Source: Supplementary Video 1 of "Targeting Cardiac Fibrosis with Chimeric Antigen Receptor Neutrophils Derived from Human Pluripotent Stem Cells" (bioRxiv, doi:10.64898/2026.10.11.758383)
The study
The authors make neutrophils from human pluripotent stem cells (H9 line) engineered with a chimeric antigen receptor (CAR) against fibroblast activation protein (FAP), a surface marker of activated cardiac fibroblasts, and test how these neutrophils behave towards such fibroblasts in culture, in organoids and in mice.

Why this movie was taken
It is part of the 2D co-culture tests. Epicardial fibroblasts, also derived from human pluripotent stem cells and activated with TGF-beta and serum, express GFP (green). They are mixed with FAP CAR neutrophils at 1:10 (fibroblasts to neutrophils). No label is described for the neutrophils; the grey image appears to be transmitted light, showing all cells. Single panel, 10x objective, 37 °C and 5% CO2, stated as one image every 5 min over 24 h. The printed clock, apparently hours:minutes, runs from 00:00 to 23:16. No scale bar. No control without neutrophils or with unmodified neutrophils is shown in this movie.

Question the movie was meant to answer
How do the GFP-expressing fibroblasts and the FAP CAR neutrophils behave and interact over about a day of co-culture?

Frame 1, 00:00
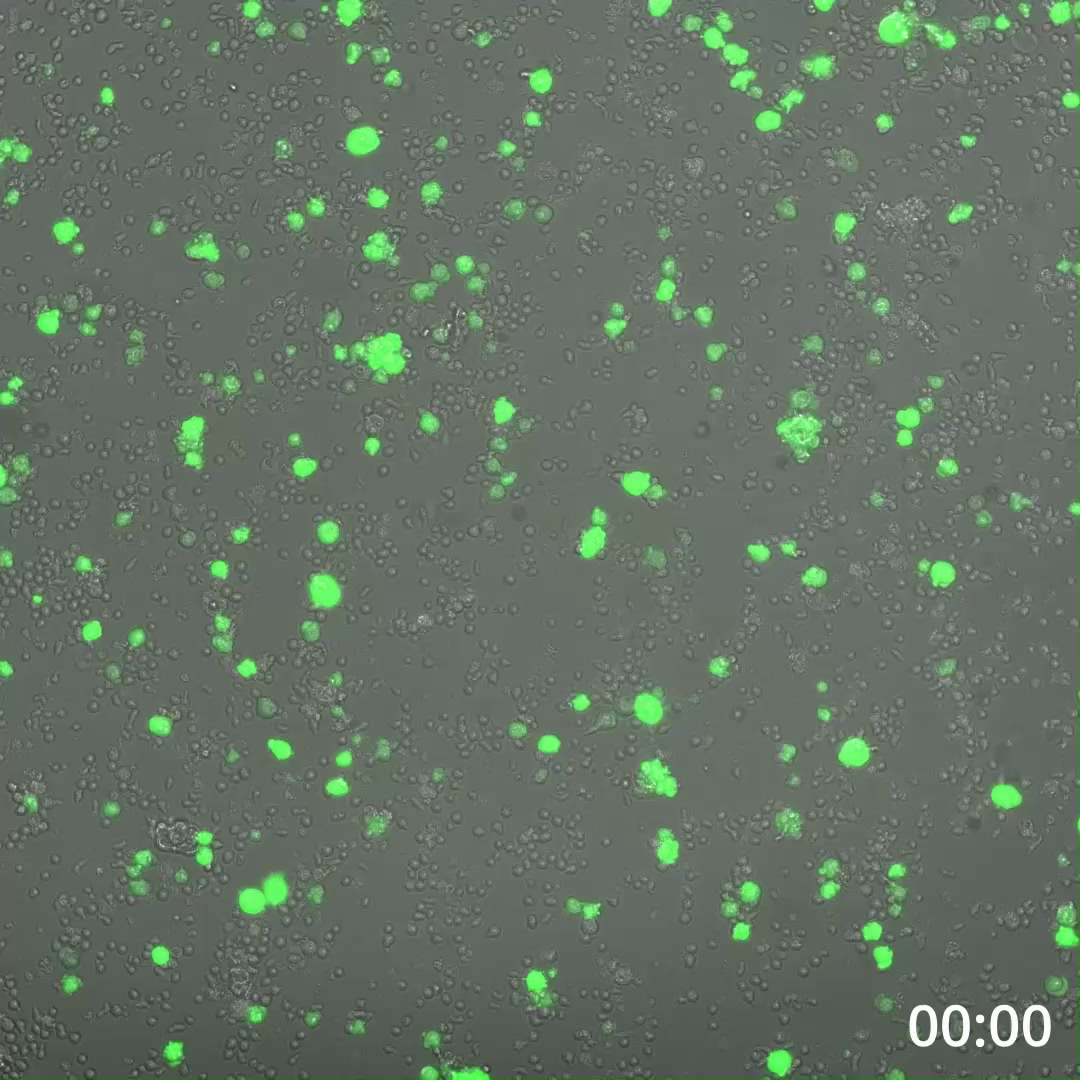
Two human stem-cell-derived cell types share this dish: epicardial fibroblasts expressing GFP and roughly ten times as many neutrophils carrying a receptor against FAP. TGF-beta pushes fibroblasts toward a contractile, matrix-producing state. On a substrate, such cells normally spread through integrin adhesions and actin stress fibres, and they display more FAP. Neutrophils crawl by actin-driven protrusion. When a CAR binds its antigen, its signalling domains should strengthen contact and trigger killing by degranulation, oxidants or phagocytosis. The experiment asks whether that happens here. Cytosolic GFP reports expression and an intact membrane, so its abrupt loss from a cell would suggest lysis, though it does not report FAP.

At the start, nearly all fibroblasts are rounded, singly or in small clumps, without the long spread bodies of adherent fibroblasts. They were probably just detached and seeded, although early injury cannot be excluded. Their GFP varies widely, probably through uneven expression, cell thickness or health. The small unlabelled cells, presumably neutrophils, lie everywhere; many are round, but some are elongated, suggesting that they have already polarised to crawl. Several fibroblasts and granular clumps have small cells against them, but one frame cannot distinguish recognition from chance settling at this density.

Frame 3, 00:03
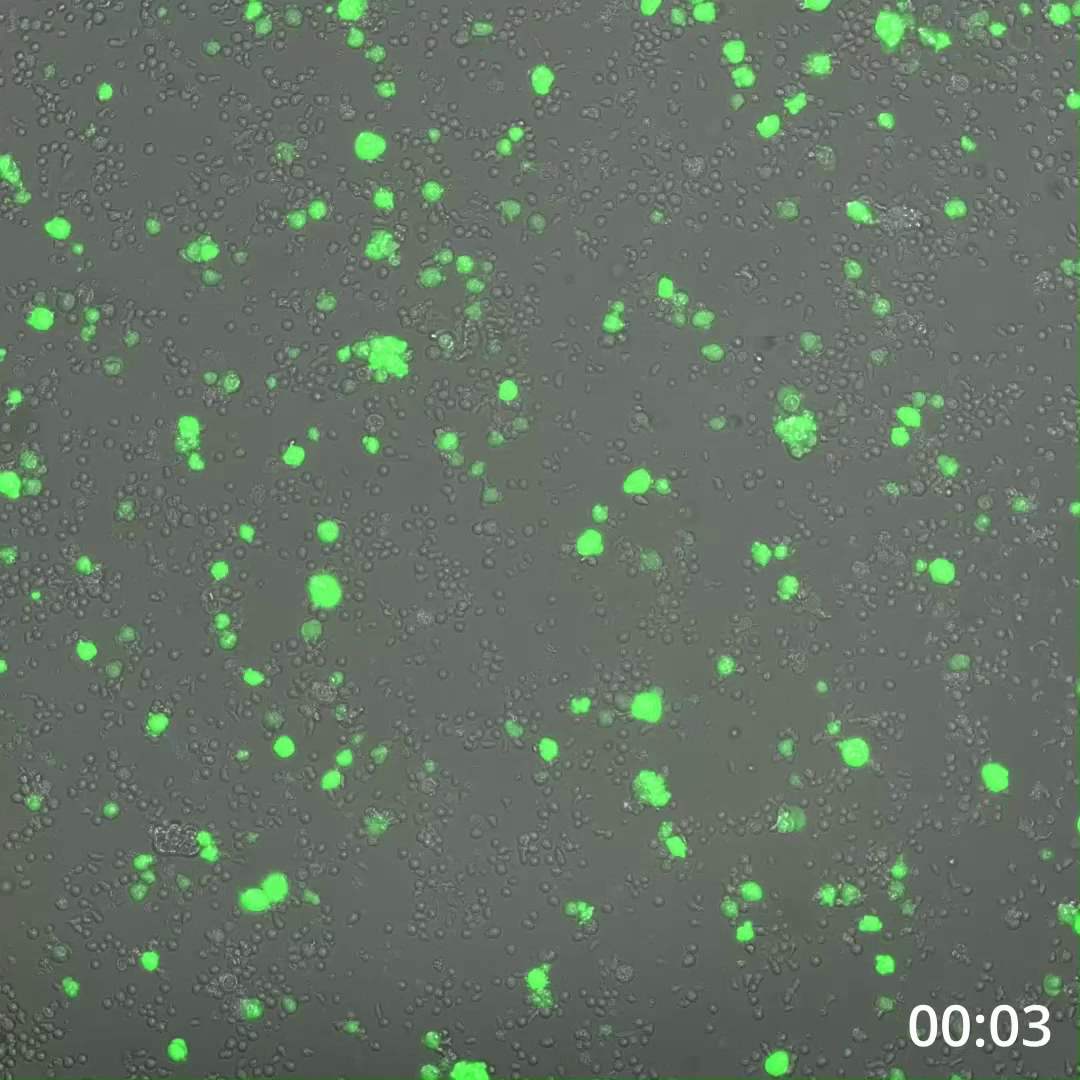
Many fibroblasts are still weakly anchored and being moved about, because several rounded ones shift by up to about a cell diameter in three minutes, in different directions, while some, including a large bright one, stay put. Fibroblast crawling is typically far slower, and none has spread, so this is probably passive rolling. Neutrophils pushing or pulling on them, or fluid flow after plating, could cause it. The differing directions argue against simple stage drift.

The small cells have rearranged too much to be matched one by one. Together with their elongated forms, this fits fast neutrophil crawling, although loose cells could also drift.

One fibroblast may already be failing: it stays almost in place as a rounded body but loses more than half of its GFP in these three minutes, which a leaking membrane would explain. Small cells lie against it, yet damage from detaching and seeding is just as likely this early. Beside a granular, GFP-mottled clump, a smooth, dim, rounded lobe could be a ballooning membrane or a pale neighbour rolling against it. The population as a whole keeps its GFP, and contacts still cannot be attributed to the CAR.

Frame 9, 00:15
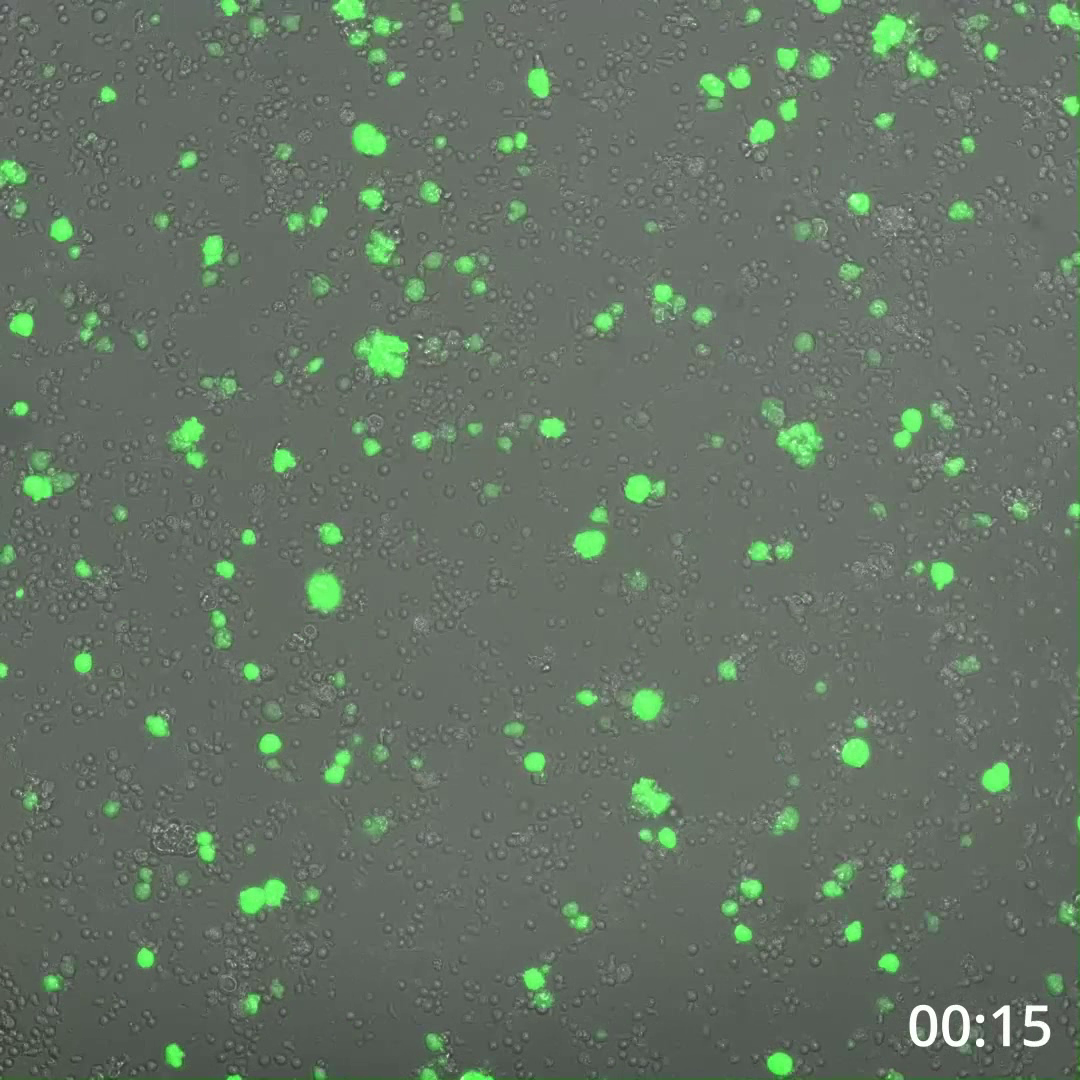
Fibroblast lysis has begun within the first quarter of an hour. By 00:07 three GFP-positive cells, including the one that was dimming at 00:03, have become pale bodies at or close to where they stood, and between 00:11 and 00:15 two more do the same. Cytosolic GFP escaping through a ruptured membrane explains this better than detachment, because a body remains, and better than focus, because neighbours stay bright. At least one other bright cell disappears without a clear remnant. Cells this early were probably injured by detachment and seeding, but rapid attack by neutrophils already touching some of them would look similar.

The survivors remain rounded, without spread adherent bodies, and several are still displaced. If matched correctly, one bright single fibroblast travels about two diameters away from its former neighbours, while the large clumps and biggest cells barely move. Single cells, with less contact and mass, are probably easier for crawling neutrophils or fluid to roll. The small cells rearrange again, but an apparent standstill midway is a repeated image, not a pause in motility.

The pale lobe has separated from the granular clump as a distinct rounded body, so it was more likely a loosely touching neighbour than a ballooning membrane.

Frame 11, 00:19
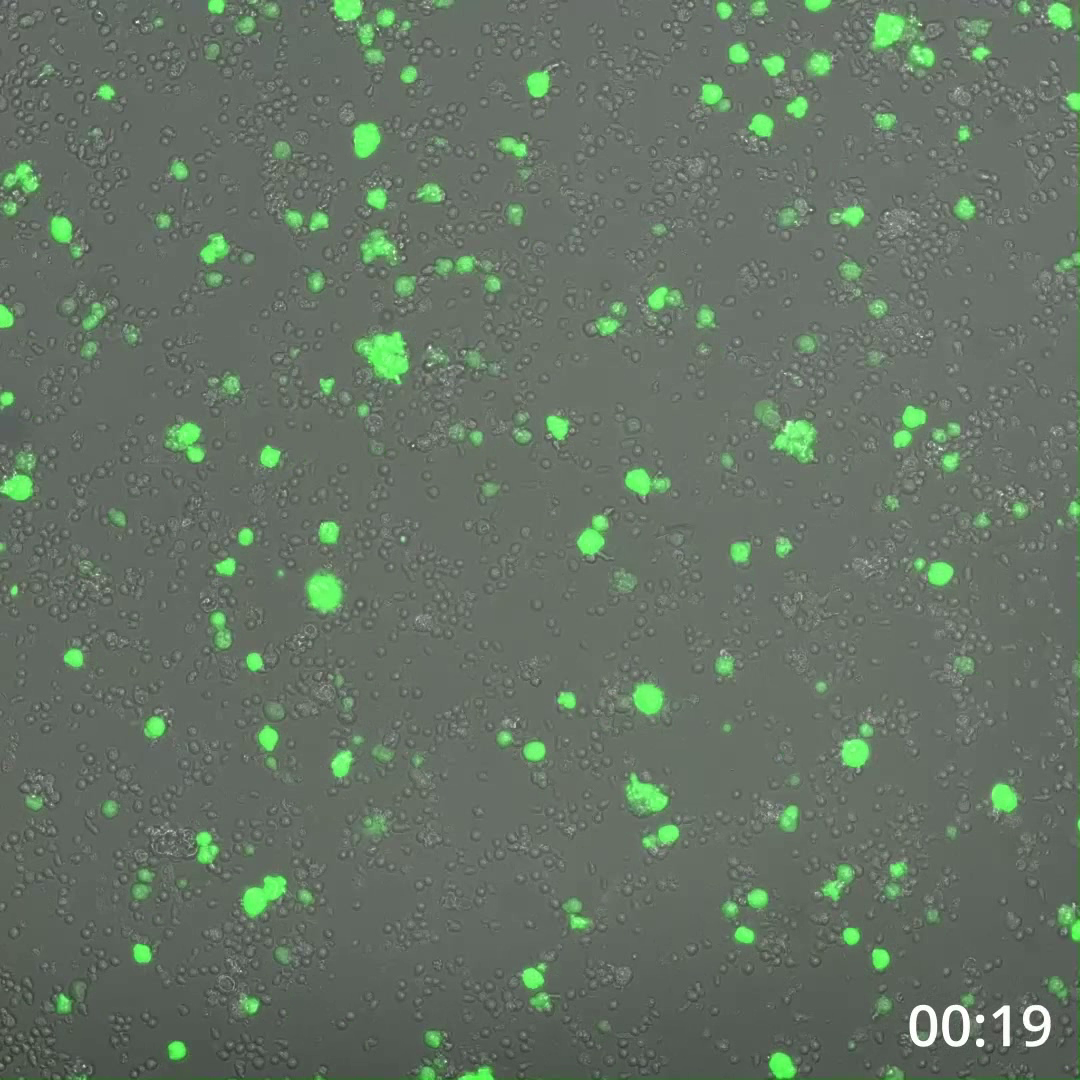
Fibroblast lysis continues at a steady pace: in these four minutes three compact, clearly GFP-positive cells are replaced by pale, rounded or granular bodies in almost the same places. One keeps a faint GFP ring and another a few fluorescent traces among crowded small cells. Cytosolic GFP leaking through a ruptured membrane could act this fast, and bodies left behind argue against the cells having rolled away. Whether neutrophils or earlier damage opened the membranes cannot be told, because small cells lie almost everywhere.

The surviving fibroblasts may be starting to grip their surroundings, although none has yet spread into a long adherent body. Several single cells have become angular or three-cornered, and short points now project from the edges of some large clumps. Actin-driven protrusion with new integrin adhesions could cause this, but neutrophils pulling or squeezing them would look similar. Many cells still shift, so anchorage remains loose. A few tiny GFP specks also appear, possibly cell fragments.

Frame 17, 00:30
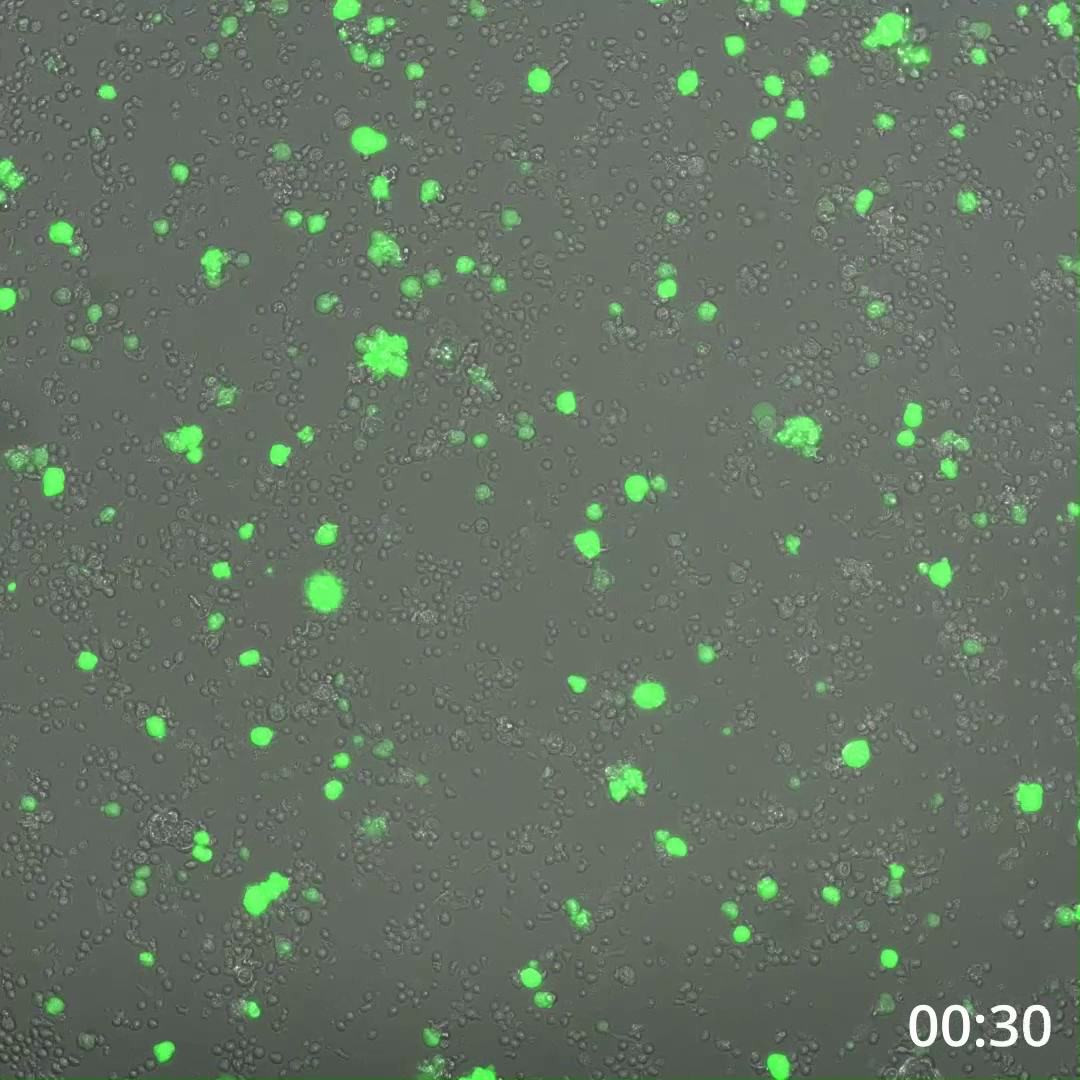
Fibroblast death is now clearly widespread. At least five GFP-positive cells turn into pale, granular bodies by about 00:22, and at least four more between 00:26 and 00:30, each at or near the cell's last position. Several of these bodies are round and appear to show a nucleus inside a thin outline, the look of a cell whose membrane has opened and whose cytosolic GFP has escaped. Detachment or focus would not leave such bodies. Brightly fluorescent objects fall by about one in eight over these eleven minutes. Seeding injury or neutrophil attack could each be responsible: small cells lie beside several victims, but also beside many survivors.

Elsewhere, a mixed clump shifts and its GFP-positive and unlabelled granular parts rearrange. Neutrophils could be pulling or crawling through it, or loosely stuck cells could be rolling.

The angular shapes noted at 00:19 look less like early attachment: one tailed fibroblast is round again, others change corners or orientation, and many still travel. Cortical contraction or neutrophil pushing explains this better than progressive spreading, which remains absent.

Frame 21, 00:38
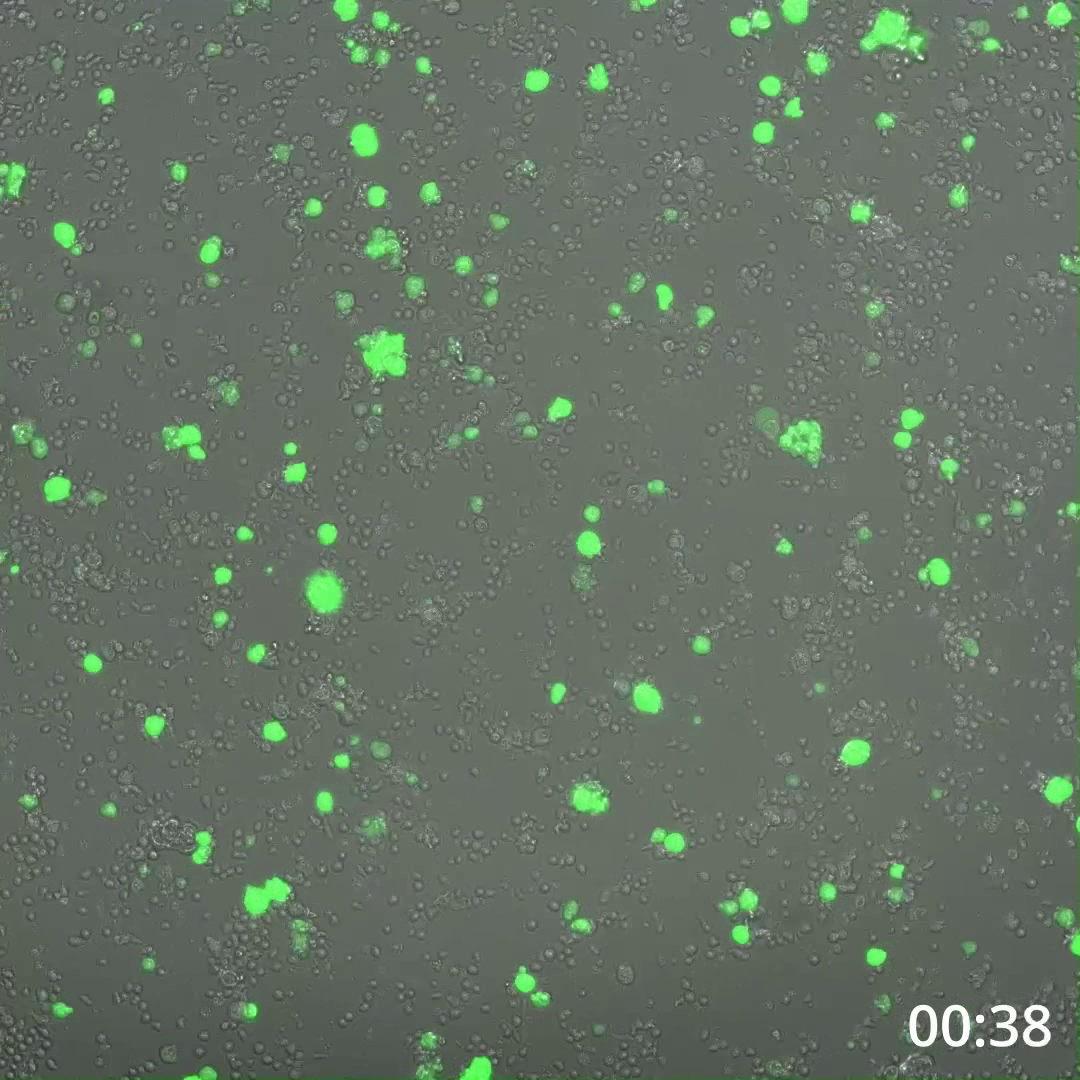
Lysis of a large fibroblast can now be followed in detail. A large, bright, rounded cell touching a weaker neighbour loses nearly all its GFP between 00:30 and 00:34, leaving a pale, similarly sized round body in place. By 00:38 that body is a faint, round outline around what looks like a nucleus, while the neighbour keeps its signal. A ruptured membrane would release cytosolic GFP this quickly; a focus shift is excluded because the body stays visible and nearby cells do not dim. At least two weaker cells elsewhere become similar pale bodies. No clear neutrophil attack precedes the large cell's loss, so seeding injury remains as plausible as CAR-triggered killing.

Most other fibroblasts keep their GFP and stay rounded. One single cell travels about four of its own diameters in a consistent direction over eight minutes, ending with small cells against it. Such persistence suggests towing or pushing by crawling neutrophils, though local flow could also do it. Elsewhere, a ragged GFP-positive clump shifts and becomes more compact, perhaps through cell–cell adhesion and contraction.

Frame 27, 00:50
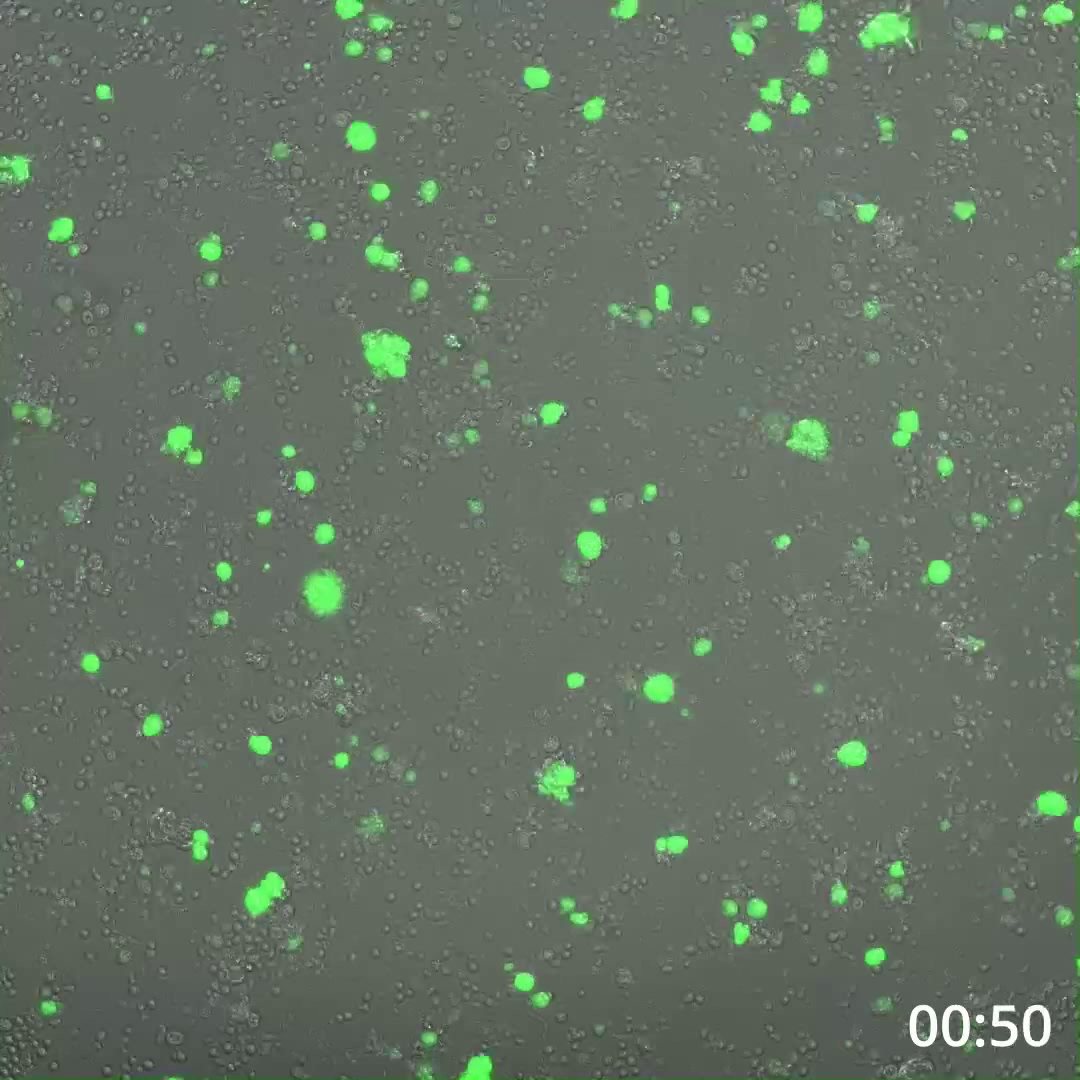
Sudden GFP loss keeps striking individual fibroblasts rather than dimming the whole population. At least three cells go between 00:38 and 00:42, each leaving a granular body about where it was. Between 00:46 and 00:50 at least four more go: two leave pale round bodies, a large, bright cell near the field's edge leaves faint granular material nearby, and one leaves no clear remnant. Membrane rupture and escape of cytosolic GFP fit most of these, with detachment possible for the last. Small cells lie around some victims, but they lie almost everywhere, and without a control, CAR killing and seeding injury remain unseparated.

Most other fibroblasts, including the largest, stay bright and rounded, and none has spread. One mixed clump moves by about its own width as its GFP-positive part stretches and then becomes ragged, with small cells at its edge. Neutrophils pulling on loosely adherent cells probably explains this, although rolling would also fit. Contrast of the small cells is weaker at 00:50, probably from focus, so their apparent thinning is not evidence of neutrophil loss.

